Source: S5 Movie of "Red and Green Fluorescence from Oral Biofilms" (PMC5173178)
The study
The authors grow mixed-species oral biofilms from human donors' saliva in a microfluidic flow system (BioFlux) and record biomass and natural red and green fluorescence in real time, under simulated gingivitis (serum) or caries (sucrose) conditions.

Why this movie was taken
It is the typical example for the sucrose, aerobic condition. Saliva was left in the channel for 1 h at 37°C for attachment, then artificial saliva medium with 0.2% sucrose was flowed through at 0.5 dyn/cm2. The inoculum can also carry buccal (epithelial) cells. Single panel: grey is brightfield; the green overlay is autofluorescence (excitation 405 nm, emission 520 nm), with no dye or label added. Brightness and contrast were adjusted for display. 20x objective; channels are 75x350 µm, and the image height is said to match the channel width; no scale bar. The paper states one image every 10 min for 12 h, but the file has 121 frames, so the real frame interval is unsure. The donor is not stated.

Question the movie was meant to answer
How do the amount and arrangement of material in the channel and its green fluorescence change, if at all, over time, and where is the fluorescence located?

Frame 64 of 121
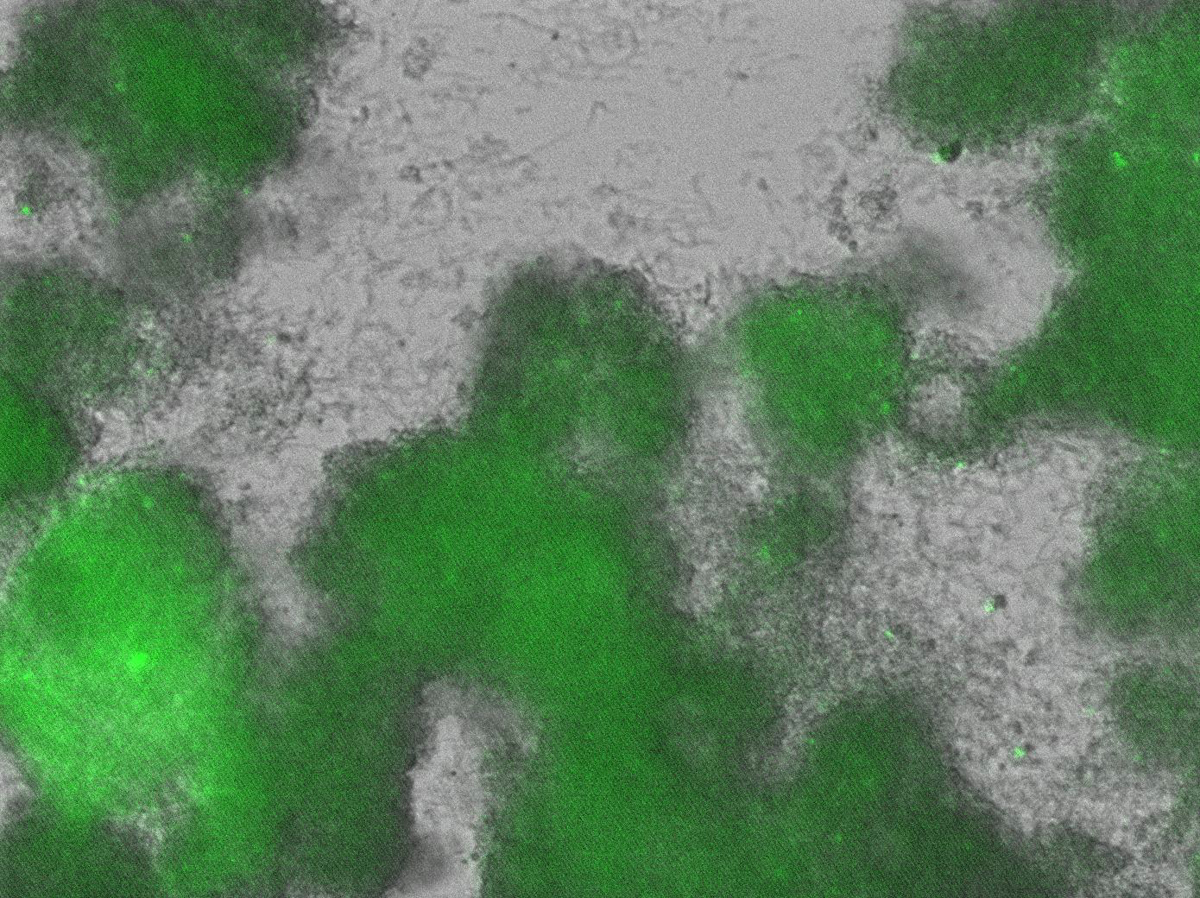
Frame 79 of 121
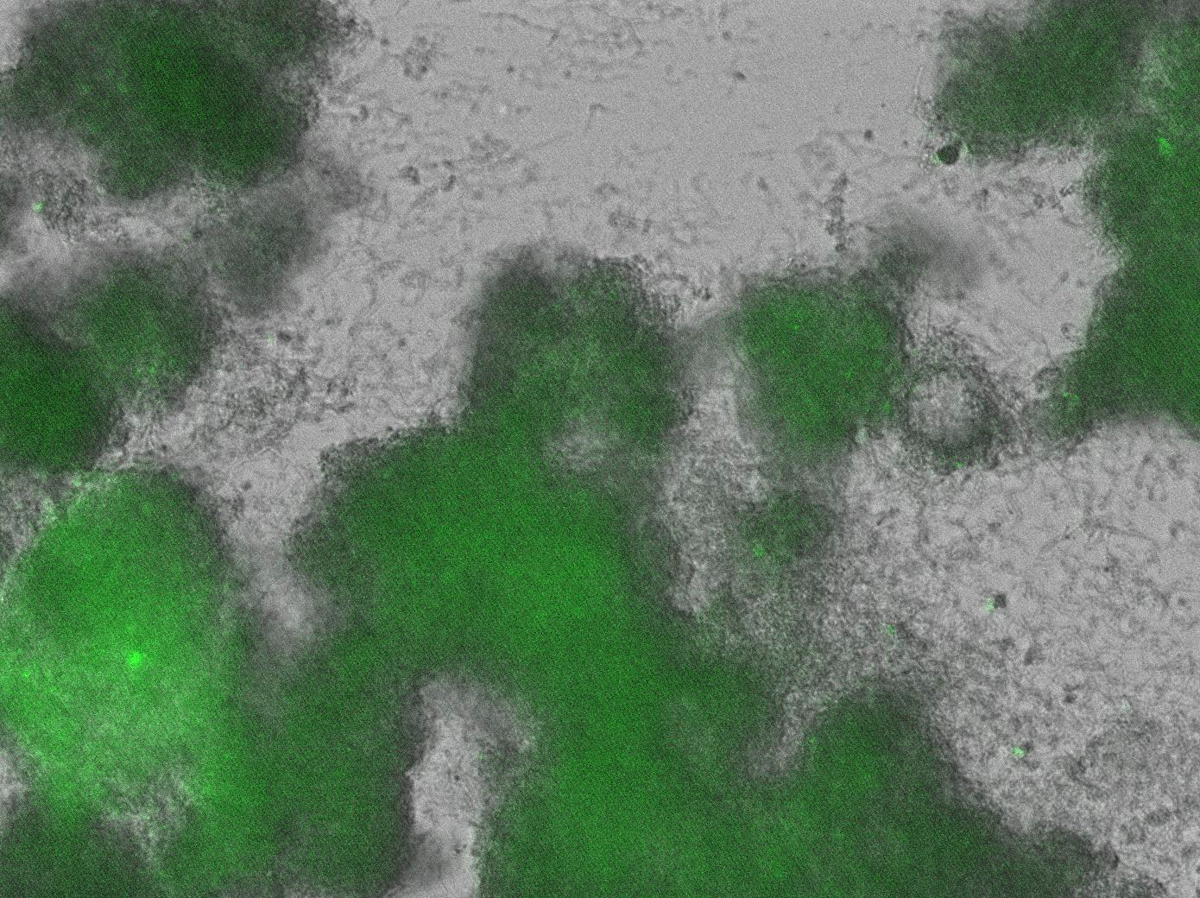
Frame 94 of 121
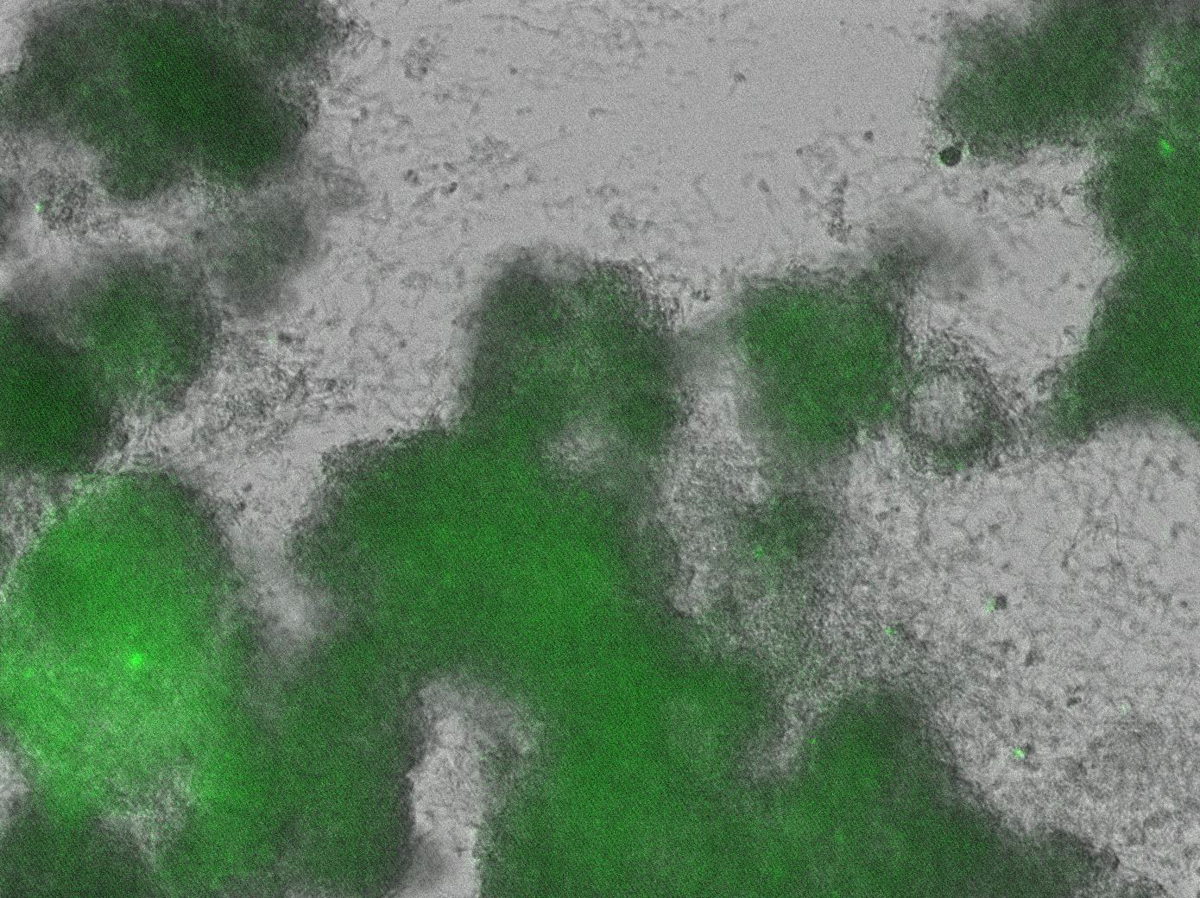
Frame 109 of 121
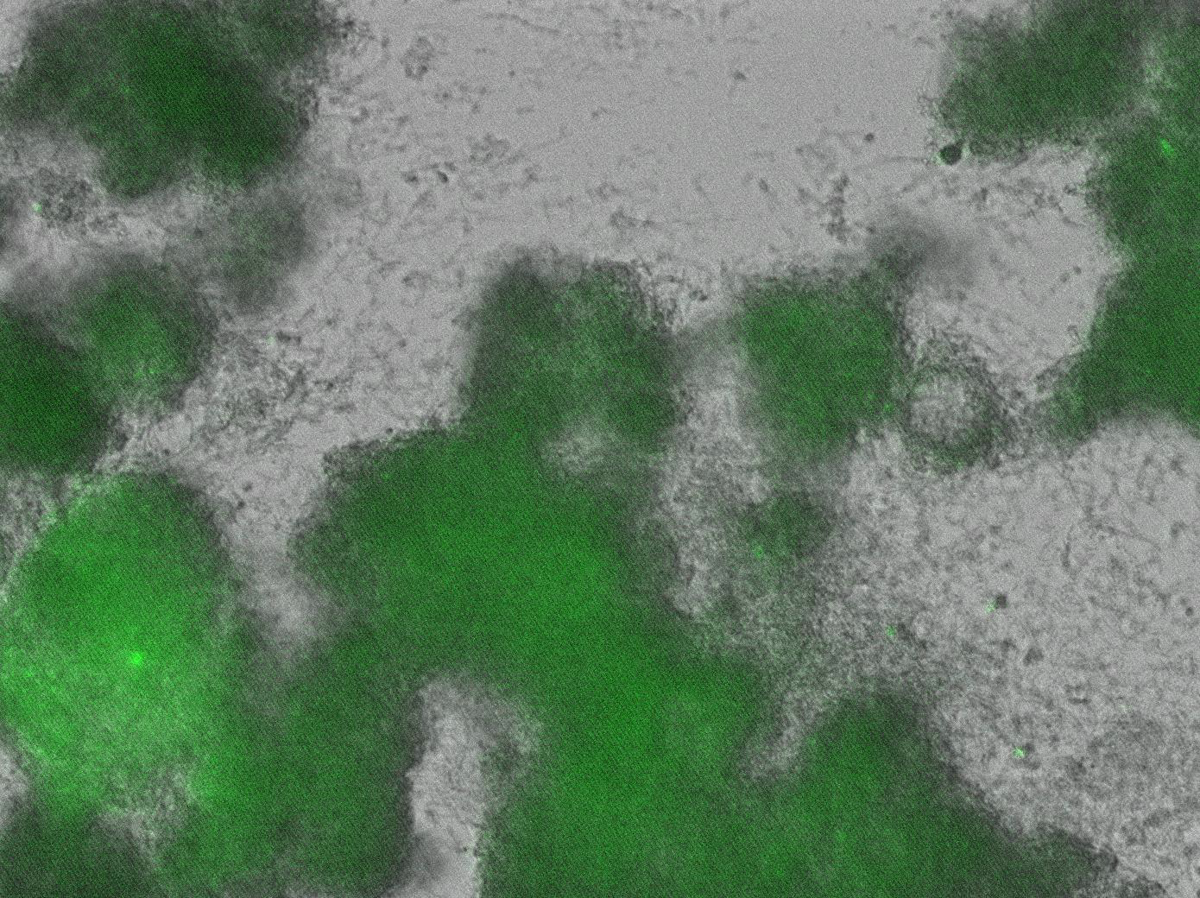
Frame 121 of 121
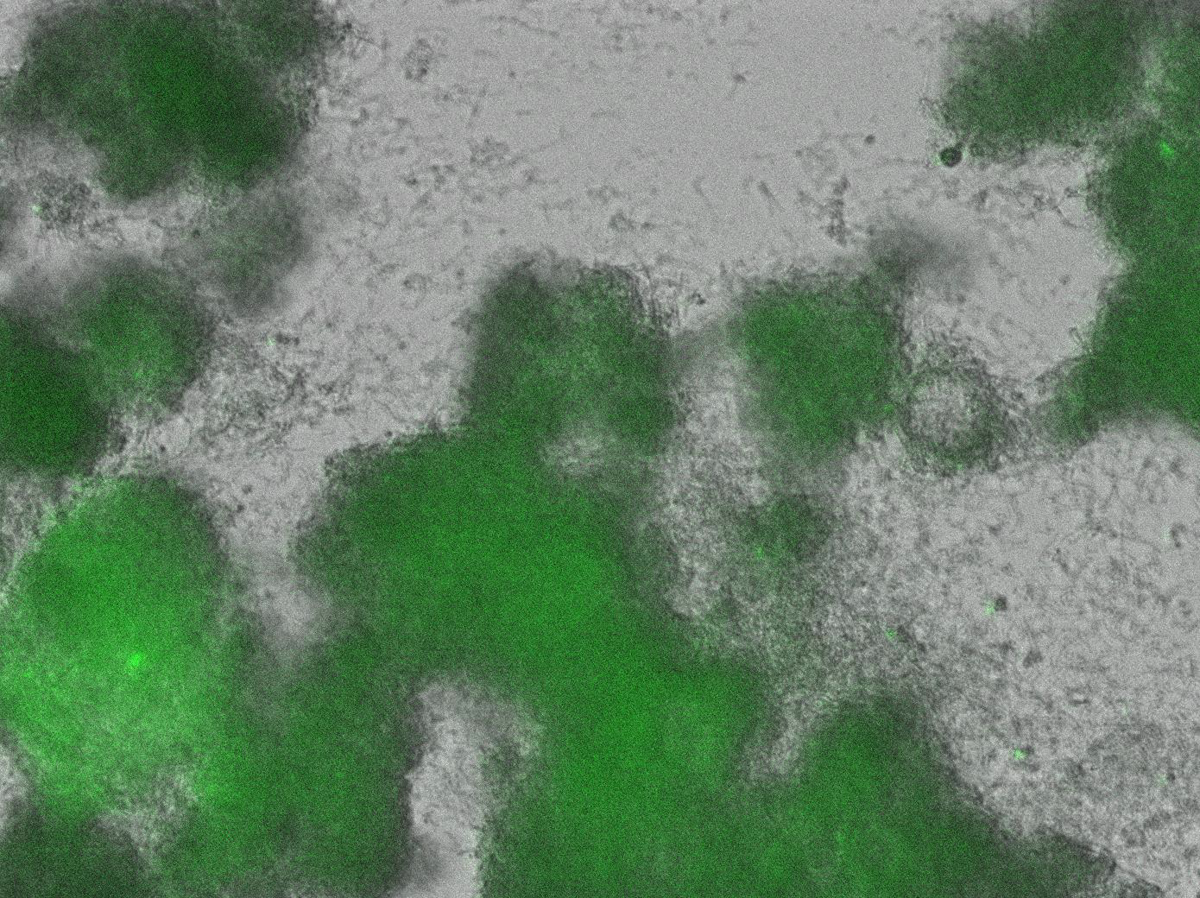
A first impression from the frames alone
Movement, capture and growth stop soon after the largest clearing, when open wall should favour regrowth. Frames 47-64 show sloughing, sliding or capture in most intervals. After one last slip by frame 65, the masses keep their outlines to frame 121, and exposed chains barely lengthen although early chains spread several-fold within a few frames. Reopening the lumen should improve nutrient supply under continued flow, so the joint arrest of transport and growth is unexpected. Inference: flow fell or bypassed this region through a blockage, leaving nutrient shortage or sucrose-derived acid. The few specks that still shift or vanish argue against complete stillness. Growth of a residual carpet under steady flow was never followed for long, so an intrinsically inactive remnant is also possible.

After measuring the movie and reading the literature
Biofilm freezes after big clumps shift
In three of three filmed fields the dental biofilm abruptly stops moving after large clumps shift or tear loose, and in the two sucrose fields the open wall then stops filling in; a clogged channel is the likeliest cause but flow was never measured, and the later frames probably run past the planned 12 hours of feeding.

What cannot be tested comes first. No movie records flow, pressure, pH, sugar or viability, and nothing outside the filmed fields is shown. My one stand-in for flow, counting specks seen in a single frame, was inconclusive: late dark specks are as frequent as at the start, and a few bright ones persist in S3. The cause is therefore inferred.

The freeze itself is seen. In S5, masses slide, arrive or leave in 14 intervals ending at frames 47-64; from frame 65 the outlines hardly change to frame 121 (overlap 0.934). The frames are not copies. On open wall, texture that doubled every 4.3 frames early on, and was still rising when it passed 0.10, stays flat at a similar value. Stillness is not complete: specks move, dark area shrinks slightly, green changes and one of nine wall blocks thickens.

All five other movies were opened; they add two independent fields, since red and green movies share a field. Motion stops abruptly in 3 of 3 fields, at about frames 40, 51-54 and 65. It follows a clearing in 2 of 3. Open wall stays flat in 2 of 3, the sucrose fields; in S3 that holds for 22 frames with over 90% of the field open. In serum, S1, the stop follows arrival of a mass, and open wall and green still rise somewhat. Clearing alone does not stop growth: S1 refilled after an early clearing, and S5 kept moving after several.

Blockage by loosened biofilm is the best explanation, about 65%. Three arrest times, each tied to mass movement, argue against one pump event, and the authors call the channels vulnerable to clogging. No plug was seen. An intrinsic stop under continued flow keeps about 15%.

Timing narrows the claim. Fig 5's 6 h image matches S1 frame 36, so frames are about 10 min apart. If S5 is alike, frames after about 73 lie past the planned 12 h, and only about eight frames test growth under planned flow.

The paper plots plateaus (Fig 4, S1 Fig), though some conditions keep rising, and Fig 2B shows a field almost unchanged from 6 to 12 h. The nearest other paper opened, PMC13520613, found far less biofilm without flow in the same device. What remains new is modest: the tie between mass movement and arrest. The practical lesson is that late plateaus and fluorescence trends here may reflect lost flow.

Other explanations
(1) Intrinsic stop from age, density or acid while flow continues: about 15%. For: S1 Fig plateaus in most conditions. Against: motion stops at nearly the same frames, and S5 wall was still filling at a similar texture value earlier. (2) Scheduled end of flow or medium exhaustion as sole cause: about 10%. Against: arrests start before about frame 73 and at three times; as an added cause later it is likely. (3) Trapped air as the plug: about 5%. Air was found in 10 of 96 channels and those were excluded. (4) Growth balanced by loss: about 3%. Against: same texture persists, r=0.80 over 50 frames. (5) Repeated frames, focus or scaling artefact: under 2%. Against: fresh noise, small drift, early growth found by the same measure.

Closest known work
Nearest: PMC5173178 (source, opened): plots the plateau and names clogging as the limit; left as new is only the frame-by-frame tie between mass movement and arrest, and the flat open wall in 2 of 3 fields. PMC13520613 (opened, methods and first results): same BioFlux 1000Z, S. mutans biofilm about 10-300-fold greater under flow than static on coated surfaces; differs in no flow loss part-way, pure or mixed S. mutans. PMC5389662 (passages opened): oxygen carried by flow controls biofilm growth; different organism, no clog. Not opened, search openings only: PMC9803713 (clogs of rigid particles in microchannels), PMC4538384 (flocs caught and sheared into streamers), PMC3179500 (pH landscapes in early dental biofilm).

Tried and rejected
Repeated frames (rejected). Drift as a cause of apparent stillness (rejected). Specks as a flow meter (inconclusive). Growth balanced by loss (unlikely). 6 min interval from 12 h over 120 steps (dropped after Fig 5 matched S1 frame 36). One plate-wide stop as trigger (disfavoured by three arrest times). Clearing as sufficient cause (rejected: S1 around frames 24-26 and S5 frames 49-50 cleared without arrest). First script gave no output and was rerun.

